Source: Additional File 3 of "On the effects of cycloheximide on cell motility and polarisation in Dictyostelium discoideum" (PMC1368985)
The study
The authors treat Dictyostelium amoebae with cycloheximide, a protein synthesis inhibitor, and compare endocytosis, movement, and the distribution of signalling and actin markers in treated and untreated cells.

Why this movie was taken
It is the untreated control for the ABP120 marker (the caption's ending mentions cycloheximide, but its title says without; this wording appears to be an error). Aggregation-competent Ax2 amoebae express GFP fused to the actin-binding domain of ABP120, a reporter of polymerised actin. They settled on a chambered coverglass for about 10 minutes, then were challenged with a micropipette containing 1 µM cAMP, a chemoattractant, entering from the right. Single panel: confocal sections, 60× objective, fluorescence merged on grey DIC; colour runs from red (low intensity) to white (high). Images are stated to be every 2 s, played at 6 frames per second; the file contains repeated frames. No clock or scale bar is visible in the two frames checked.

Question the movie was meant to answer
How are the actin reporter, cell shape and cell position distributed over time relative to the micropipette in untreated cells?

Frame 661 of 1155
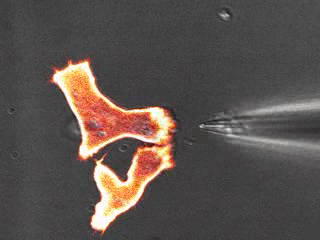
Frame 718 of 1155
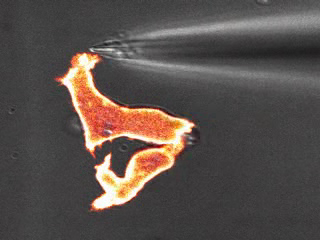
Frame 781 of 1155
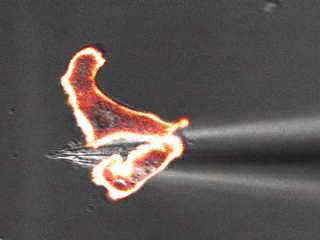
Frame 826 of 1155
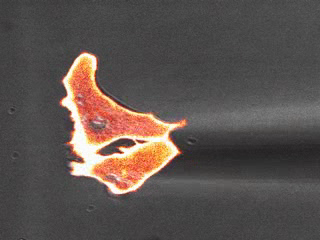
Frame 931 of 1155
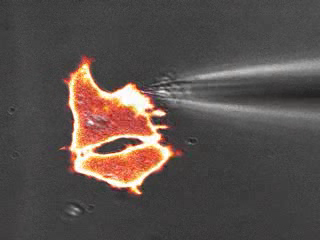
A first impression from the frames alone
Wide actin burst in both cells with simultaneous loss of cortical signal on one flank. Seen: between 758 and 781, ABP120 reporter thickens along near and distant cortex of both cells. Their cytoplasm dims enough to expose organelle texture, while the first cell's concave flank thins. By 823-826 the cytoplasm has brightened again and dense actin is restricted mainly to the corners near the tip. Established: a sudden global cAMP rise triggers a transient cortical actin response. Inference: the response is wide but has a sharply excluded zone, as if one flank loses filaments or reporter while the rest gains them. Competition for reporter, active local inhibition and mechanical disturbance by the pipette are all possible.

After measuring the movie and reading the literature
Actin flares near pipette, fades on far flank
In one amoeba, about four to eight seconds after a chemoattractant pipette was drawn in beside it, an actin marker left the cell interior and piled up on the edges nearest the tip while one stretch of the opposite flank lost much of its marker, an event seen clearly once in twelve pipette moves.

The tests that would name a cause, a buffer-filled pipette and a second actin probe, do not exist in this material. What can be said is descriptive, and it is narrower than the first reader's claim.

The event is real in one cell. The cAMP pipette tip is drawn into the gap between two amoebae at 767-775. At 777, in one 2 s image, the first cell's interior dims: red-minus-blue falls from about 158 to 108-118, reaches 62-80 at 787, and recovers by 813. The tip-side edges thicken, the left from 5 to 8.5 px and the lower from 5.5 to 10.5 px, while the lower concave flank narrows from 4.5 to 2.5 px and retracts about 3 px. Background and debris contrast do not step, so a gain or global focus change is unlikely.

Counting shrinks it. Across 12 pipette positions this is the deepest interior dip (0.51 of baseline; next 0.71) and the largest tip-side gain (2.12). Only here, 1 of 12, does more than a quarter of the bright averted cortex lose half its signal; one weaker case follows the move at 209. Averaged over all averted cortex, however, the loss is only to 0.83, within the spread at arbitrary times. The second cell's outer edge stays flat, so 1 of 2 cells shows flank loss. None of three other movies repeats it: two have no suitable cortex or marker state, one is a different marker, and interior dips in the actin-GFP movie come much later after pipette moves.

I think this is an unusually strong first-peak response with ordinary repolarisation. The timing fits the paper's bulk F-actin peak at 5 s (Fig. 2iv). Mechanical disturbance is a serious rival: the tip passes between the cells, and brief shear flow gives a response peaking at 6-9 s. Reporter dilution alone fits poorly, because the flank stays low after the interior recovers. Whether filaments or only reporter were lost is untested.

Figure 3E shows this cell to 138 s, before the event near 310 s; the text passages read report polymerisation beside the pipette but no far-flank loss. The nearest opened precedent, PMC3795335, shows ABD-GFP loss from the ventral contact area during the primary response to uniform cAMP. What remains new is a lateral flank, seen clearly once. That is a minor new case of a known kind.

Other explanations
1. Reporter competition (sole cause about 15%): free GFP-ABD drains to new filaments so old filaments look dimmer. FOR: interior and flank fall in the same image. AGAINST: flank stays low (434; profile 286 at 827) after the interior recovers.
2. Mechanical or flow trigger by the pipette (about 20%): the tip is pulled between the cells, over cell 2, and this is the strongest event of 12; brief shear flow gives cortical relocalisation peaking at 6-9 s. AGAINST: tip-side bursts occur at other positions too. Not separable without a buffer pipette.
3. Local lifting or tilt of cell 1 in the section (about 10%): FOR, edge moves 3 px and texture appears. AGAINST, debris contrast steady and other edges of cell 1 brighten; debris on glass cannot exclude lifting of the cell.
4. Gain, scaling, bleaching, splice (under 3%): background flat, signal recovers, edges change in opposite directions.
5. Active rear inhibition beyond ordinary repolarisation: within the 60% group or separate, not distinguishable; about 8%.

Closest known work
Nearest: PMC3795335 (opened). Same: ABD-GFP, 1 uM cAMP, primary F-actin response within about 12 s, and loss of probe at the ventral contact area during that response. Different: uniform stimulus, ventral surface, many cells. What is left as new: a lateral flank opposite a pipette, in 1 cell and 1 clear event.
PMC8415421 (opened): brief shear flow gives cortical relocalisation peaking 6-9 s and cytosolic drop as readout; no flank loss in passages read.
PMC6449030 (opened): uniform cAMP raises cortical talin B while myosin II and talin A leave the cortex; other markers.
PMC1368985: source, opened.
Not tested: PMC2242746, tried as a polarity-reversal paper, is not in the open collection; title searches did not find it or a front/tail kinetics paper. PMC8595366 and PMC4272253 seen as abstracts only.

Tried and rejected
First segmentation rejected white pixels and falsely showed tip-side edges falling; replaced. The cell 2 outer region of a check was not used. Angular-sector kymograph confounded by shape change. Summed colour intensity not used as reporter mass. Pooled tip-averted cortex test did not single out the event; it averages the concave flank with other averted edges, but it counts against a cell-wide loss. Local-window test: arbitrary starts often give deep drops because edges move or another cell enters (e.g. 515 near x=165, y=204), so its minimum was rejected as evidence and only the fraction halved is quoted. Claim that S5 dips repeat the event: withdrawn after timing check. Cell 2 interior dimming set aside because the pipette streak crosses it.

